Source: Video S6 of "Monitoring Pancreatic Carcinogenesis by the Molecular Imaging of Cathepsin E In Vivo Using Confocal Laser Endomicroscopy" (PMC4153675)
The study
The authors place a particle of the carcinogen DMBA in the tail of the pancreas of male SD rats and examine the tissue over the following months, using a fluorescent probe for the protease cathepsin E (CTSE).

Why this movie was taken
It belongs to a series made in living, anaesthetised rats at day 0, 30, 60, 90, 120 and 150 after DMBA placement; this file is listed as day 150. The probe, a fluorescein-labelled peptide on polylysine, is quenched until CTSE cuts it, and was injected intravenously 72 h before imaging. A handheld confocal endomicroscopy probe was inserted through a small abdominal incision (excitation 488 nm, detection 505-585 nm). One oval field of view is shown; the colour scale (dark blue to cyan) is not explained, but presumably shows signal intensity. The printed clock runs from about 1.0 to 4.0 s. Scale bar 20 µm.

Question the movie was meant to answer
At this time point, how much activated probe signal is there in the pancreas, and how is it distributed?

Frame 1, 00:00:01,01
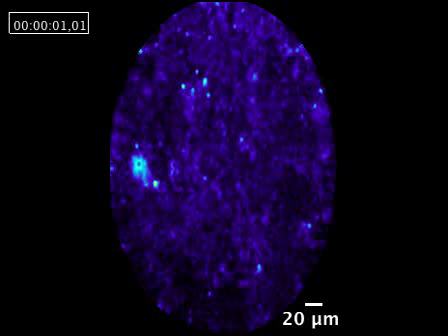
The system is the tail of a living rat's pancreas, normally mostly acinar cells that secrete digestive enzymes into small ducts, with islets, vessels and sparse stroma between them. DMBA, once metabolised, forms DNA adducts; implanted in rat pancreas it gave mostly ductal adenocarcinoma within 3-5 months in other work, though not in every animal [PMC3931407]. Cathepsin E, an aspartic protease of endosomal compartments, is scarce in benign pancreas and raised in precursor lesions and carcinoma [PMC13296544]; macrophages and dendritic cells also make it [PMC3855462]. Cells probably take up the polylysine probe by endocytosis, and cleavage then frees its fluorescein, so signal reports probe delivery, uptake and accumulated cutting over 72 h, not enzyme amount alone.

At day 150, activated probe is strongly focal here. One patch roughly 20 by 35 µm, the size of one large cell or a few cells, stands out with an intense spot beside it; its dim centre, only 3-4 µm across, is small for a nucleus but could be a narrow lumen or a gap. Elsewhere, scattered puncta a few micrometres across, including a group of five within about 30 µm, fit loaded endosomes or lysosomes, or small cell fragments. The faint mottle is poor evidence of tissue, because much of it sits in the same places in the day 60 and day 90 recordings and so probably belongs to the imaging probe. The signal cannot tell neoplastic cells from macrophages, and one field may miss a lesion.

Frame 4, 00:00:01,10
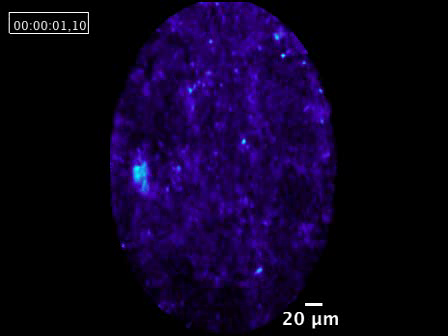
The pancreas keeps its main store of activated probe while the tissue probably slides under the imaging probe. The large patch moves about 8-9 µm away from the upper edge within one acquisition, and a punctum near the middle of the field shifts only 3-4 µm, which suggests the soft gland deformed or was cut at a new depth, through breathing, pulse or the handheld probe. A punctum lower down also shifts little, but a spot lies at the same place in the day 60 and day 90 recordings, so it is probably at least partly a mark of the imaging probe, such as residue or an uneven fibre, and a poor guide to tissue motion.

The intense spot beside the patch is gone, the group of five is reduced to one clear punctum and faint specks, and new puncta appear near the upper edge. By the clock, about 0.09 s passed, far too short for net CTSE cleavage or endosomal transport to redistribute a 72 h signal. Small bodies leaving and entering focus explain this best; carriage in blood is possible. The patch's dim centre has also vanished, so it is weak evidence for a nucleus or lumen.

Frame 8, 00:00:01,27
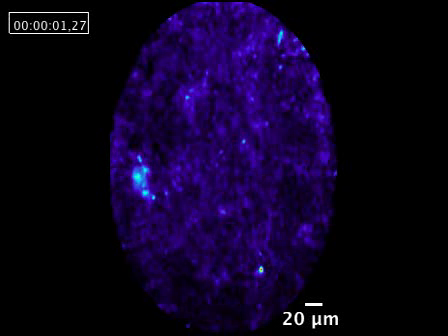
The pancreas carries its main store of activated probe a little farther from the upper edge, while a more changeable set of puncta turns over around it. Over 0.17 s the large patch drifts about 3-6 µm, continuing its last shift, and a small satellite above its core follows. The central punctum barely moves, although it dims, so the motion is uneven or partly in depth.

The patch now breaks up into a granular core with small bright bodies at both ends, as expected if several loaded vesicle clusters or cells lie at slightly different depths. The lower punctum tightens and gives the strongest local signal yet; a loaded body coming into focus could do this, but so could tissue signal passing over a mark on the imaging probe, and new CTSE cutting is unlikely in this time.

At the former group of five, two bright puncta appear and then give way to one. A slender body about 17 µm long appears near the upper edge and lasts two acquisitions; it could be a spindle-shaped cell or a smeared round one. Carriage in a capillary remains possible, though no punctum can be followed along a path.

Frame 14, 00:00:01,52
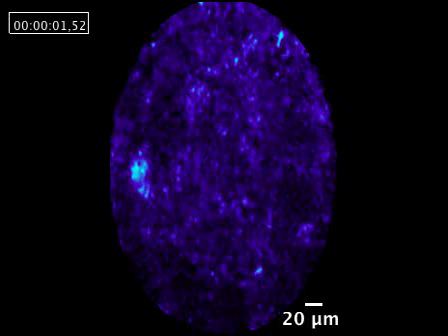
The pancreas keeps its activated probe in the same few stores as the tissue moves again, now in the opposite direction. By the last acquisition the patch's bright core sits about 6-7 µm nearer the upper edge, with a ragged lower tail. The slender body near the upper edge moves less than 2 µm. Such uneven displacement fits soft tissue deforming or tilting through focus better than whole-field drift. The lower punctum dims and smears, but as a suspected probe mark it says little about where the tissue went.

The slender body's persistence makes it probably a resident cell or a loaded structure along stroma or a vessel, and a passing blood cell less likely. Below it, one punctum brightens over two acquisitions to a strong peak, then vanishes; the central punctum is already gone, and the former group of five becomes a granular cluster. Focus changes remain the simplest cause, and nothing calls for new CTSE cutting. The faint mottle holds still throughout, as a pattern of the imaging probe would, so it cannot show that the tissue was still.

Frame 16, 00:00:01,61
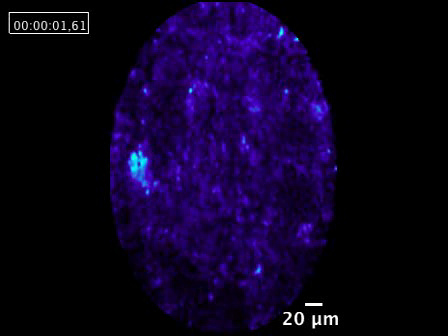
The pancreas shifts again within about 0.09 s, carrying its stores of activated probe with it. The bulk of the large patch and the slender body both sit about 7-8 µm nearer the upper edge, although they lie more than 200 µm apart, so a broad stretch of tissue probably moved together. The lower punctum moves only 1-2 µm, which is expected if it is partly a mark of the imaging probe. The slender body also shortens to about 12 µm, so part of it has probably left focus.

The patch is back within about 3 µm of where it lay at 1.01 s, and a dim spot 3-4 µm across is again enclosed by bright granules. One swing away and back in 0.6 s is close to the pace of breathing; anaesthetised rats in other work took about 2 breaths and 6 heartbeats per second [PMC12143490]. A single return does not yet establish a rhythm. The dim spot is small for a nucleus; a gap between loaded vesicles or a narrow lumen is possible.

The two puncta below the slender body disappear, the former group of five again shows one sharp punctum, and others brighten elsewhere. These small bodies probably cross the focal plane; nothing requires new CTSE cutting.

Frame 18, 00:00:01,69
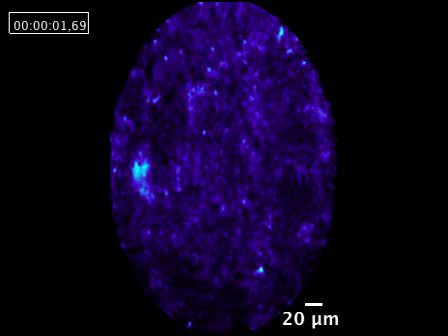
The pancreas carries its large probe-loaded patch back away from the upper edge, so tissue motion looks more like an oscillation than one-way drift. The patch's core shifts about 9 µm within 0.08 s, roughly undoing the previous displacement. Two positions near the upper edge, at 1.01 and 1.61 s, now bracket one excursion away from it, and a third swing has begun. Breathing would rock the gland at about this pace, while the pulse of an anaesthetised rat is several times faster; two swings are too few to be sure.

The slender body, over 200 µm from the patch, moves less than 1 µm here, so deformation is uneven across the field even though both moved together just before.

The patch's dim centre closes again, leaving only a notch, so whether it shows depends on where the tissue lies. The former group of five reverts to a granular arc. Puncta vanish and appear elsewhere, probably as the focal plane meets different loaded vesicles or small cells; nothing indicates fresh CTSE cleavage.

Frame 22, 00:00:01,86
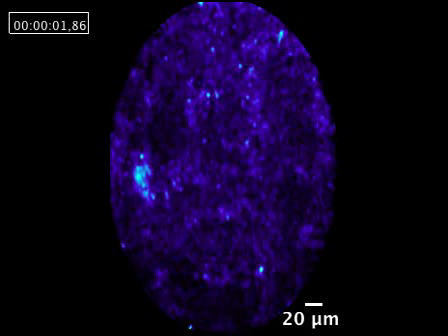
The pancreas keeps its activated probe in the same stores while the patch completes its return swing, mostly after 1.78 s. The large patch's core then moves about 6 µm farther from the upper edge and ends within about 2 µm of where it lay at 1.44 s; the slender body follows by a few micrometres. Going toward the upper edge and back in roughly 0.4 s supports a rocking motion, probably breathing, with uneven stretching or tilting added.

The patch now resolves into separate granules, with a detached spot above its core and several bodies along its tail. Together they span about 50 µm, which suggests several loaded cells, perhaps along a ductal lesion or as a macrophage cluster; the core alone, about 20 by 35 µm, could still be one large cell.

The former group of five sharpens from an arc into distinct puncta, while others brighten along a faint band, possibly stroma or a vessel. One punctum fades and returns in place, favouring focus change over flow or new CTSE cleavage.

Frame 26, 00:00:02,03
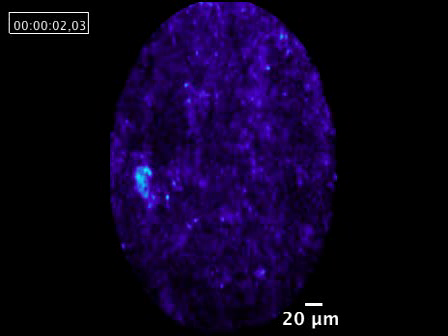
The pancreas probably moves along the viewing axis now, taking many small probe-loaded bodies out of focus while its main store stays in the optical section. The large patch shifts only 2-3 µm and stays bright, but the former group of five fades stepwise, and most puncta along the faint band are lost by 2.03 s, leaving diffuse signal, as small objects do when they defocus. With the patch still bright, and a punctum beside it brightening, bleaching or a general loss of sensitivity is unlikely. The lower punctum also fades and spreads almost in place; a fixed mark on the imaging probe would not be expected to defocus with the tissue, so some tissue signal may be mixed into it.

The patch probably extends deeper than the puncta. Its core is again compact and granular, about 20 by 35 µm, and the detached spot above it is gone.

The slender body persists at 1.95 s, then only two small spots remain. A tilted cell cut at another depth could explain this, but its identity is less certain.

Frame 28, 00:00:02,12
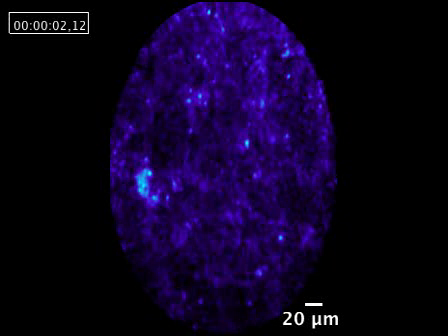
The pancreas brings many small probe-loaded bodies back into the optical section within about 0.09 s, supporting the idea that they had moved out of focus and had not bleached or lost their fluorescein. At least four puncta reappear within about 20 µm, probably the former group of five, and a strong central punctum forms where only diffuse signal lay. The lower punctum stays dim, so the recovery is not general across the field.

The large patch shifts only a few micrometres, again consistent with a thicker store. Its core narrows into a crescent while a granule in its tail brightens almost in place and the punctum beside it dims. Such opposite changes suggest tilting or uneven deformation and several stores at different depths, without deciding between one cell and several.

Near the upper edge, a bright body now lies about 19 µm from the two spots left by the slender body. It may be the same cell displaced or a neighbour coming into focus. Nothing requires new CTSE cutting.

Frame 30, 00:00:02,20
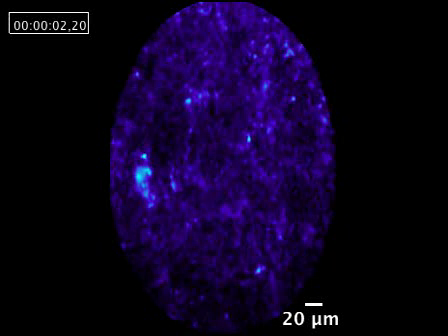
The pancreas again presents a slightly different section of the same probe-loaded stores, with uneven motion the likeliest cause. Within about 0.08 s the large patch's upper hook and two puncta of the former group of five stay within about 1-2 µm, while the central punctum shifts about 4 µm toward the upper edge. In that group, one punctum strengthens as its neighbour about 13 µm away fades, as slight tilting would produce.

The patch's detached upper spot brightens again after its earlier loss, making it probably a satellite of loaded vesicles or a small cell. Core and tail now join over about 45 µm, so several cells, perhaps a stretch of duct lining, or an elongated macrophage are possible; the join could also depend on focus.

Near the upper edge, the bright body becomes a three-pronged cluster, weakening my spindle-cell reading if it is the same body. No change requires new CTSE cutting.

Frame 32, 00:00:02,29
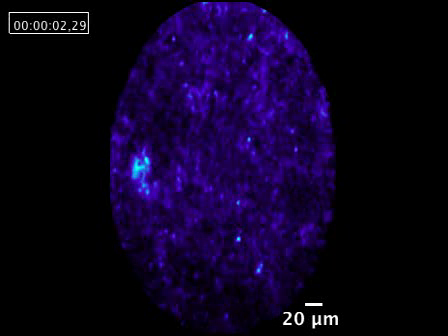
The pancreas swings its main probe-loaded store toward the upper edge again, for the third time in this recording. Within about 0.09 s the large patch's core moves about 9-10 µm that way, and the faint elongated body beside it also moves several µm. Its earlier extremes were at 1.01 and 1.61 s, so swings come about 0.6-0.7 s apart, or 90-100 per minute. That is close to breathing in an anaesthetised rat and far slower than its heart. The central punctum stays within 1 µm but dims, so motion differs between places.

The patch's core opens into a branched shape around a dim notch, joined to a few separate tail granules by only a thin strand. This suggests clustered vesicles or cells at different depths, seen from a slightly different cut each time the tissue swings.

The former group of five loses its brightest punctum and becomes diffuse, while two puncta appear about 40 µm apart above the lower punctum. The three-pronged cluster is replaced by a single spot about 18 µm away, whose identity is uncertain. Simultaneous gains and losses favour refocusing over fresh CTSE cleavage.

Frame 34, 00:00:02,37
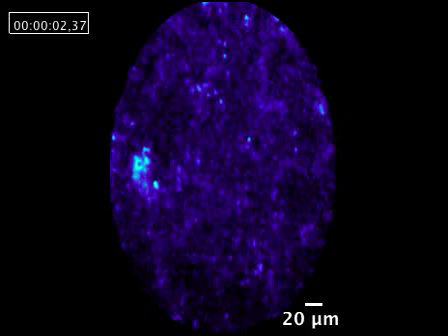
The pancreas stays near the upper extreme of its swing and probably tilts or deforms, so the optical section gains loaded bodies in some places and loses them in others. Within about 0.08 s, the former group of five returns from diffuse signal as several puncta. Meanwhile the two puncta above the lower punctum vanish and the lower punctum dims almost in place. New CTSE cutting would not explain the losses, whereas refocusing explains both.

The large patch's core shifts only about 3 µm and again encloses a dim spot, with its hook sharper. The spot lies within about 1 µm of its place in the field at 1.01 and 1.61 s, although the core's position differed by up to 3-4 µm. It could be a gap or narrow lumen seen whenever the tissue swings this way, or a weak point in the imaging probe beneath a bright patch. The tail granules blur as the faint body beside them becomes a compact, intense punctum almost in place, probably a satellite such as a loaded vesicle cluster or small cell at another depth.

The central punctum stays put beside a dark gap roughly 10 µm across. The same gap lies there in recordings from other days, so it belongs to the imaging probe and not to a nucleus, vessel or lumen.

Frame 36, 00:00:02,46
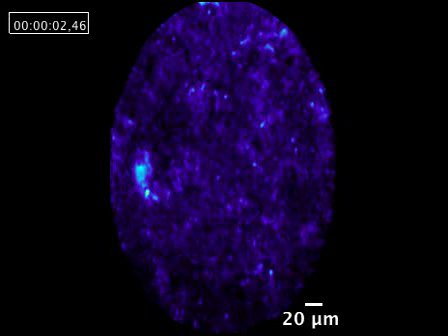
The pancreas swings its main probe-loaded store back away from the upper edge within one acquisition of about 0.09 s, completing another breathing-like excursion. The large patch's core moves about 9-10 µm, roughly undoing its jump at 2.29 s. It also loses its enclosed dim spot and becomes smoother, as a defocused cluster would, while a granule at the end of its tail sharpens into the strongest local signal. The punctum beside the tail leaves its place. A weaker spot about 15 µm farther along may be the same satellite, carried with the patch and partly out of focus.

The central punctum disappears, and new puncta over 20 µm away are probably different bodies. A sharp body appears about 13 µm from the lower punctum's site, which stays dim; no spot lies at that exact place in the day 60 or 90 recordings, so it is probably a small loaded body in the tissue. Near the upper edge, several short bodies replace the single spot, perhaps loaded stromal or immune cells. The mixed gains and losses give no evidence of new CTSE cutting.

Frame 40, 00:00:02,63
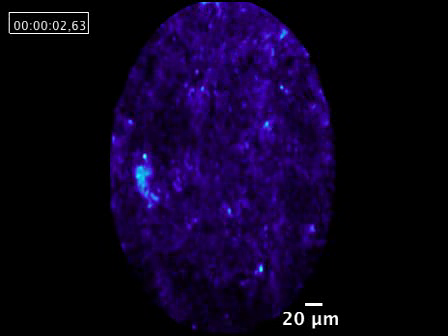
The pancreas now changes mainly in which depth is sharp, while its largest probe-loaded store drifts only a little. Over 0.17 s the large patch's core moves about 4 µm farther from the upper edge. At 2.63 s its smooth core and tail resolve into a granular curve about 45 µm long, and the satellite above it sharpens almost in place. The tail's formerly strongest granule dims. This supports my earlier defocus reading and fits several loaded vesicle clusters or cells at slightly different depths.

The sharp body near the lower punctum is lost by 2.54 s as the patch moves on, so it was probably in the section only at that stage of the swing. The lower punctum itself returns strongly by 2.63 s at the place it held before; because the imaging probe carries a mark there, this need not be a loaded body coming into focus.

The short bodies near the upper edge are mostly lost in steps, so they may be thin or lie at a different depth. Another punctum peaks at 2.54 s and vanishes by 2.63 s, so new CTSE cutting is an unlikely cause.

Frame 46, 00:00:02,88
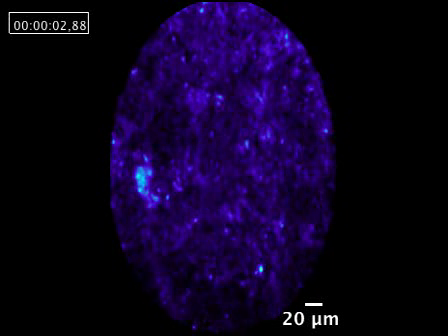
The pancreas holds its main store of activated probe nearly still while the smaller loaded bodies keep changing, so tissue motion is probably gentler here, with shifts in depth dominating. Over 0.25 s the large patch's core moves only about 2-4 µm. The satellite above it dims and a small granule appears beyond its tail, consistent with separate stores at different depths.

Across the gland, one punctum sits at the edge of a fainter halo roughly the size of a cell. It fades by 2.71 s, then is lost by 2.88 s as granules sharpen within the halo about 11 µm away. This could be one cell with loaded endosomes or lysosomes at several depths, or a small cell cluster. Another punctum vanishes at 2.71 s, returns about 4 µm away at 2.80 s and dims again, which refocusing explains better than CTSE cutting.

The lower punctum looks almost unchanged, as a mark on the imaging probe would; it adds no evidence about the tissue.

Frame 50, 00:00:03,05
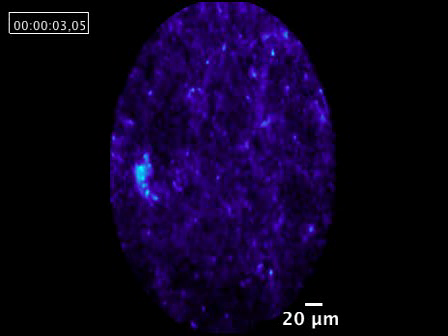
The pancreas lets its main probe-loaded store drift about 3-5 µm toward the upper edge, a smaller version of the earlier swings and about 0.68 s after the last one, while the optical section probably meets a slightly different depth across much of the gland. The patch's tail resolves into a chain of granules, and the satellite above it becomes almost continuous with the core. The granule beyond the tail is lost, so the patch again looks like several loaded vesicle clusters or cells at different depths.

The lower punctum fades sharply by 2.97 s. By 3.05 s a sharp body lies about 12 µm away, matching the one seen at 2.46 s. The patch holds the same position both times, within about 1 µm, so this is probably a small loaded body brought into the section at one stage of each swing.

Beside the cell-sized halo, a strong punctum returns at 2.97 s, then a dimmer slanted body about 11 µm long replaces it. That body lies at the end of a faint band, possibly stroma or a vessel, while new puncta appear toward the upper edge. Such gains and losses within 0.09 s still do not indicate new CTSE cutting.

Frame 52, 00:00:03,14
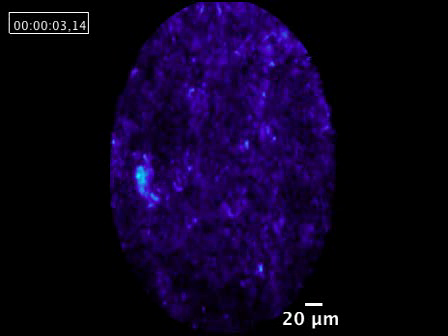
The pancreas swings back a little, and with it a different depth of its probe-loaded stores comes into view. Within about 0.09 s the large patch's core shifts about 4 µm away from the upper edge; its tail granules blur into a short fork and its satellite dims, keeping several stores at different depths likely. The sharp body near the lower punctum disappears at the same moment, as it did after 2.46 s, so it probably leaves the section whenever the tissue moves on. The lower punctum returns at its usual site, where the imaging probe also carries a mark, so its return cannot show that a second body came into focus.

Toward the side of the gland, another punctum spreads almost in place into a faint blur, as a defocused body would. Most puncta toward the upper edge fade. The slanted body gives way to two smaller ones 10-20 µm away, while a nearby diffuse spot sharpens almost in place, so uniform drift cannot explain both.

A faint arc about 25 µm wide also appears, possibly the edge of a cell cluster or acinus, but it is barely above the mottle. Nothing requires new CTSE cutting.

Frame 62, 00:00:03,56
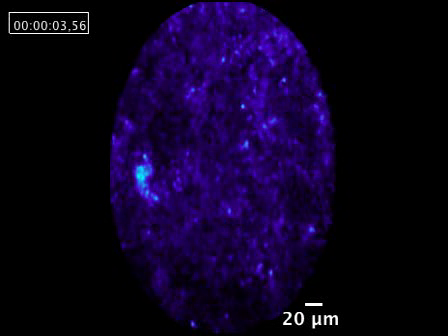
The pancreas holds its probe-loaded stores nearly still, with most of the reshuffling after 3.31 s; compression may exaggerate the earlier calm. The large patch's core stays within about 2-3 µm until 3.48 s, then by 3.56 s begins a small drift of 2-4 µm toward the upper edge, as its hook and satellite sharpen and its forked tail becomes a granular chain. This is expected for several stores at different depths.

At 3.56 s the sharp body about 13 µm from the lower punctum appears for the third time, each time with the patch slightly displaced toward the upper edge and 0.5-0.6 s after the last. That recurrence fits one small loaded body carried in and out of the section by a rhythmic tissue movement, probably breathing. The lower punctum stays strong to 3.39 s and fades at 3.48 s, but as a suspected probe mark it adds little. The central punctum dims at 3.39-3.48 s and recovers within about 2 µm, which favours refocusing over flow.

The faint arc is gone, with one punctum near its base, so an acinar or cluster edge is unlikely. Other small bodies appear toward the upper edge and side of the gland, probably entering focus; nothing requires new CTSE cutting.

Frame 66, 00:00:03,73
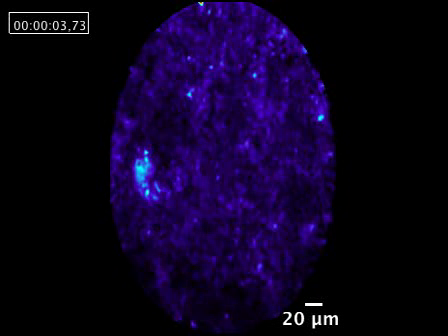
The pancreas swings its main store of activated probe toward the upper edge again, about 0.68 s after the small excursion at 3.05 s, with some local stretching or tilt. The upper part of the large patch, core and satellite, moves about 4-5 µm, while its tail end stays almost in place. By 3.73 s the core is broader and more granular, and a slender body about 12 µm long appears beside the tail. It could be a thin cell process or merged vesicles that had been out of focus.

The sharp body near the lower punctum's site disappears by 3.65 s, as it has each time the tissue moved on. Toward the upper edge, a pair of puncta about 8 µm apart trades brightness: the stronger one vanishes as its companion sharpens almost in place. The central punctum fades to diffuse signal, while another at the side brightens. These 0.09 s exchanges make new CTSE cutting unlikely. An intense spot at the upper margin is cut off, so its source is unknown.

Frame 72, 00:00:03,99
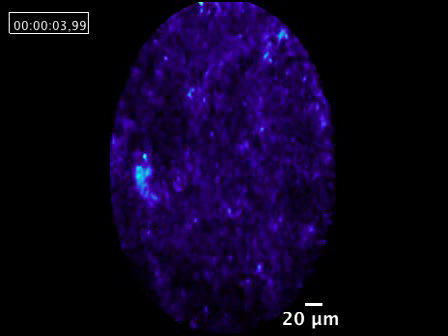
The pancreas ends the recording with its main store of activated probe still in place, as the tissue relaxes from its last swing. The large patch's satellite and core move back about 4-5 µm from the upper edge, while the tail end stays put. The slender body beside the tail is lost by 3.82 s and the tail granules smooth out, probably by leaving focus.

Near the upper edge, a cluster brightens by 3.82 s and persists. A nearby punctum strengthens by 3.90 s, then appears as several short bodies, perhaps vesicles within one cell or neighbouring cells. The strong side punctum gives way to a diffuse body about 5 µm away. Many puncta have appeared only briefly; most are probably loaded bodies crossing the section as the gland rocks, but some could be passing blood cells.

Over 3 s, activated probe thus stays focal, with one lasting patch and scattered small bodies. This fits CTSE activity in a lesion, but cannot distinguish neoplastic cells from macrophages.

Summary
The tail of the rat pancreas, 150 days after DMBA placement, holds activated probe in a few discrete stores. Cells probably endocytose the quenched peptide over 72 h, and cathepsin E cuts it in endosomal compartments, leaving free fluorescein. Signal therefore records delivery, uptake and accumulated cleavage together.

From 1.01 to 3.99 s, one large patch persists as a core of about 20 by 35 µm, reaching about 45 µm with its tail. It appears ring-like at 1.01 s, branched at 2.29 s, and granular and curved at 2.88 and 3.99 s, so it probably contains loaded vesicles or cells at several depths. The patch rocks toward the upper edge and back, with extremes near 1.01, 1.61, 2.37, 3.05 and 3.73 s, about every 0.6-0.75 s; swings reach 10-15 µm early and mostly 3-8 µm later. About 90 per minute is close to breathing and far from heart rate in anaesthetised rats (116-125 breaths, 357-379 beats per minute in other work [PMC12143490]). Small bodies enter and leave the section with this motion; one near the lower punctum appears at 2.46, 3.05 and 3.56 s. Some brief puncta could be passing cells. No change requires new cathepsin E cutting, which this short recording could not establish.

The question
The movie answers partly. Distribution is clear: activated probe is strongly focal, with one lasting patch covering roughly 0.6% of the field, several recurring puncta and others seen briefly. Frames at 1.01, 1.69, 2.29, 2.88 and 3.99 s all show this. Much of the fine mottle, the dark gap near the centre and part of the lower punctum recur at the same places in the day 60 and 90 recordings, so they belong at least partly to the imaging probe.

The amount is not answered by this movie alone. In the companion recordings the displayed signal is lowest at day 0 and highest here: bright signal covers about 1% of this field, none at day 0 and at most 0.2% on the other days. That fits more accumulated cleavage late on, but only if display settings match; it is one field per day, and the rise is not steady, since day 120 is dimmer than day 90. Focal cathepsin E activity in a lesion is plausible, but macrophages that took up and cut the probe would look similar.

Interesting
First, the patch is granular, with a satellite near its core. It could be a ductal lesion, a macrophage cluster or one large loaded cell. I am fairly confident of several stores, but unsure of cell type. Depth stacks, then marking the site for cathepsin E, cytokeratin 19 and CD68 staining, would test this.

Second, the patch's rocking is fairly sure, though only about four cycles are seen; breathing as its cause is probable. The slender body over 200 µm away moved with it at 1.61 s but not at 1.69 s, so the gland also deforms unevenly. Recording respiration and pulse during imaging would test both.

Third, at 1.01, 1.61 and 2.37 s, near the extremes of the swing, the patch encloses a dim spot 3-4 µm across at the same place in the field. A narrow lumen or gap returning with each breath, or a weak point in the imaging probe, could explain it. Confidence is low; moving the probe sideways and adding nuclear and vascular dyes would separate these.

